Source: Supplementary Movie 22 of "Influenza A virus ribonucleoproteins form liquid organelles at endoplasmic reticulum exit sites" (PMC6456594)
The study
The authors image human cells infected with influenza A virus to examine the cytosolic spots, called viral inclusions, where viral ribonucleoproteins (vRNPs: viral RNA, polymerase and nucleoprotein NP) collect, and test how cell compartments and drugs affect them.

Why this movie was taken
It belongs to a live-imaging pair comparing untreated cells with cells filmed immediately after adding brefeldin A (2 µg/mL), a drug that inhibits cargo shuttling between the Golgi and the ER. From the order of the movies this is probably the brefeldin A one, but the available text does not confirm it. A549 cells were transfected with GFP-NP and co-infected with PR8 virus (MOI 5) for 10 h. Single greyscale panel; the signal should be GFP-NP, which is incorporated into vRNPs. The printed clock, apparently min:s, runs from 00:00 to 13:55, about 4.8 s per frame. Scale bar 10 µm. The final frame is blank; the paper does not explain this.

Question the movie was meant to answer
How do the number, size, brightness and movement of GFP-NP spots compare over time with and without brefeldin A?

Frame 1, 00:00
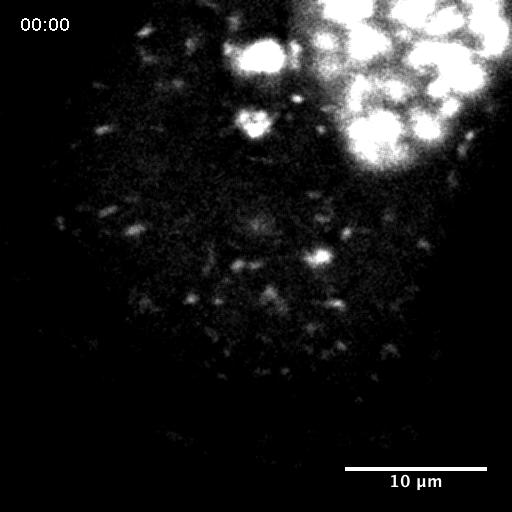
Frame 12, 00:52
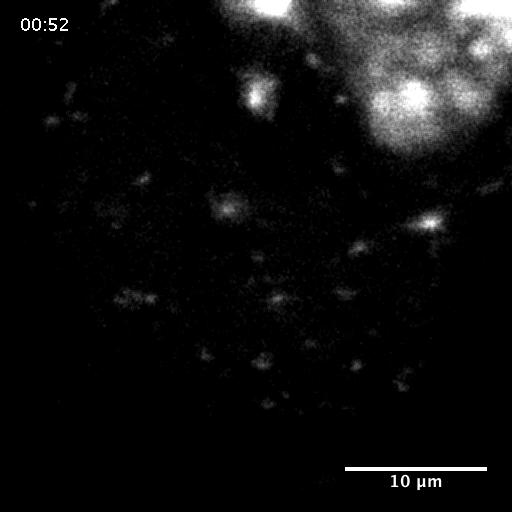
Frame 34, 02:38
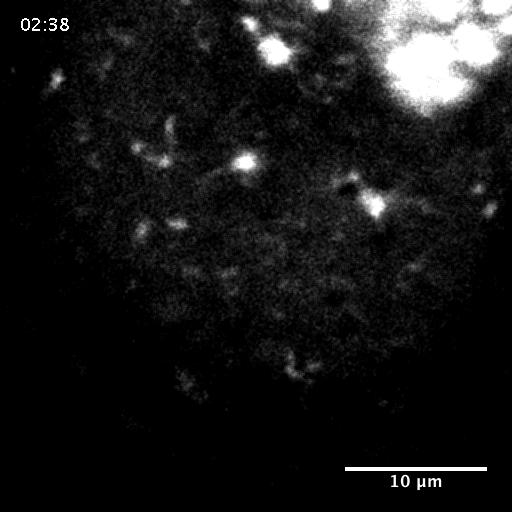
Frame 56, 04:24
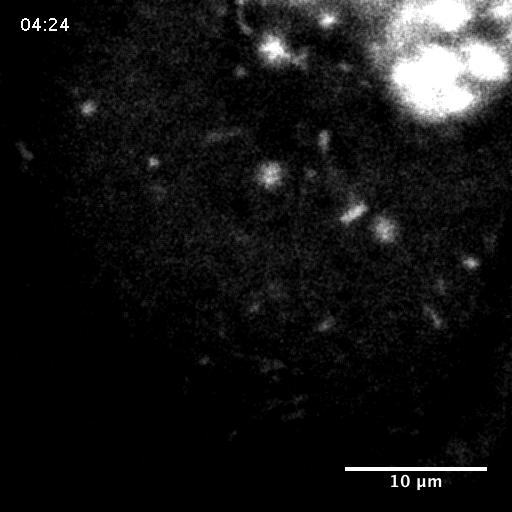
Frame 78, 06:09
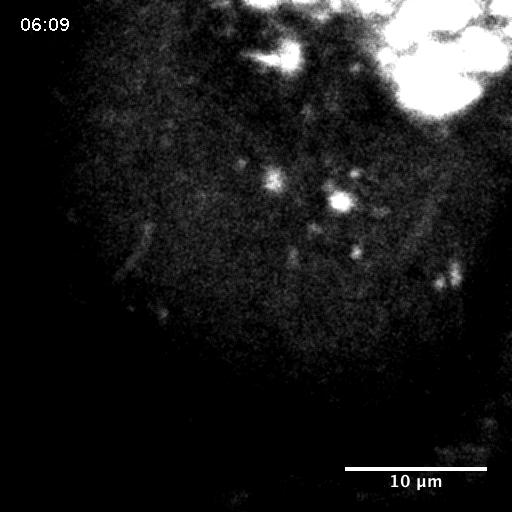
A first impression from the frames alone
Small outer inclusions give way to a smooth diffuse NP pool while the large perinuclear inclusion survives. Seen: many discrete GFP-NP spots at 00:00 are reduced to a few by 09:07, and the diffuse signal becomes smoother and higher. The earlier notes put the spot share of outer-cytosol signal at about 50% at the start and about 10% at 09:00, with the fall holding through bright and dim frames. The largest inclusion beside the nucleus is still there at 13:50. Known: brefeldin A has been reported to dissolve inclusions (PMC10154025). Inference: if small droplets were only feeding large ones (ripening), the diffuse pool should stay flat or fall. A rising pool fits better with a raised concentration threshold for condensation, or with vRNPs released from their membrane platform, large bodies being slower to dissolve. The treatment is unconfirmed, and focus and magnification change during the movie.

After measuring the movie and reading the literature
Brefeldin A depletes outer flu inclusions within minutes
In the one brefeldin A-treated cell shown, outer influenza inclusions lose most of their signal within minutes, as the authors already report, but it is the larger outer spots that go, and the movie does not show the lost signal becoming diffuse protein.

Two parts of the finding fail, so they come first. In the outer cytosol the number of small spots is no lower at frames 101-115 than just before the drug (17.9 against 15.4 per frame; a stricter threshold gives 4.4 against 7.8), while large ones fall 6.2 to 1.6 and medium ones 6.4 to 2.4. Small first, large last is therefore not what happens, although shrinking large spots may refill the small class. And the diffuse signal does not rise in step with spot loss: its main increase comes within about 15 s around drug addition, together with a brighter outside-cell background and nucleus, while spot mass goes up. Afterwards the outer background shows no trend, though a fixed lower-cytosol region rises slightly.

The depletion itself is real in this one cell. Brefeldin A was added at 01'45. Spot share is steady before it and falls from about 0.28 to 0.02 after it. It still falls in brightness-matched frames, after black-level matching, and when the nucleus is sharp again late in the movie. Outer spot mass ends 80% below its pre-drug value. Share shows no comparable net fall in 3 of 3 untreated, medium or DMSO movies, and the same measurement detects dissolution in the water movie. Against specificity, raw spot count drifts down before the drug and falls by about 38% in untreated Movie 10.

Near the nucleus, spot mass is about the same just before the drug and at 09:07, or a third lower than right after addition. One body is saturated and persists. Position rather than size may matter, but this is one cell, one plane, with saturated pixels, a zoom to about 0.63x that leaves the scale bar unchanged, and no z-stack. Mechanism is untested: a raised condensation threshold, release from Rab11 membranes and ripening cannot be separated here. Filamentous vRNP signal under BFA and Rab11a tubules under BFA are published; I measured no increase in elongation.

The paper already reports dissolution within 5 min, quantifies it in fixed cells (Fig. 6c, with fewer large inclusions) and prints stills of this movie (Fig. 6e). The Supplementary Information does not mention BFA. What remains is an unreplicated near/far difference.

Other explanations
1. Spots left the focal plane: ~15% as main cause. For: view shifts at frames 12, 25 and 116-122, one plane only. Against: share unchanged by the frame-12 shift and still low when the nucleus is sharp again.
2. Display gain/black level or bleaching: ~5% for the spot loss, ~75% for most of the diffuse jump. Against for spots: persists at matched background and saturation. For the jump: cell, outside and nucleus brighten together in ~15 s.
3. Raised condensation threshold with large bodies slowest (the first reader's reading): the size part came out against it, though large spots shrinking into the small class could keep small counts up. Threshold part untestable with clipped and saturated pixels; ~30%.
4. Ripening or fusion into the perinuclear body: ~10-15%. Its measured mass does not rise (79k before, 82k at 101-115), but saturation would hide a gain.
5. Rab11-membrane remodelling with vRNP release: ~45%, may coexist with dissolution. Tubular forms are visible, but mean axis ratio stays 1.7-1.9 with no increase.

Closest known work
Nearest: PMC6456594 (source, opened): same cell, same loss, fixed-cell statistics; what is left is only the near/far difference, in 1 cell.
PMC10154025 (opened at keywords): cites the source for dissolution by BFA; no BFA measurement found.
PMC3120830 (opened at keywords): Fig. S2 legend notes a filamentous vRNP signal in BFA-treated MDCK cells; fixed cells, other dose and duration.
PMC13408501 (opened at keywords): Rab11a tubules under BFA; uninfected cells.
PMC10607852 (opened): single planes capture large shifts, but small changes depend on plane; methods only.
PMC10695400 (opened): no BFA match.

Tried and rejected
Duplicated frames: none. Drift: only discrete view changes. Gain multiplication makes noise count as spots, so absolute counts are not used alone. Elongation over time: no change. Zoom-corrected counts: inflated by upsampling and wider field, so only share used. Two large mid-cytosol inclusions: traces flicker too much for rates, weaker by frames 105-115. The first version of the noise null returned nothing; a lighter version worked.

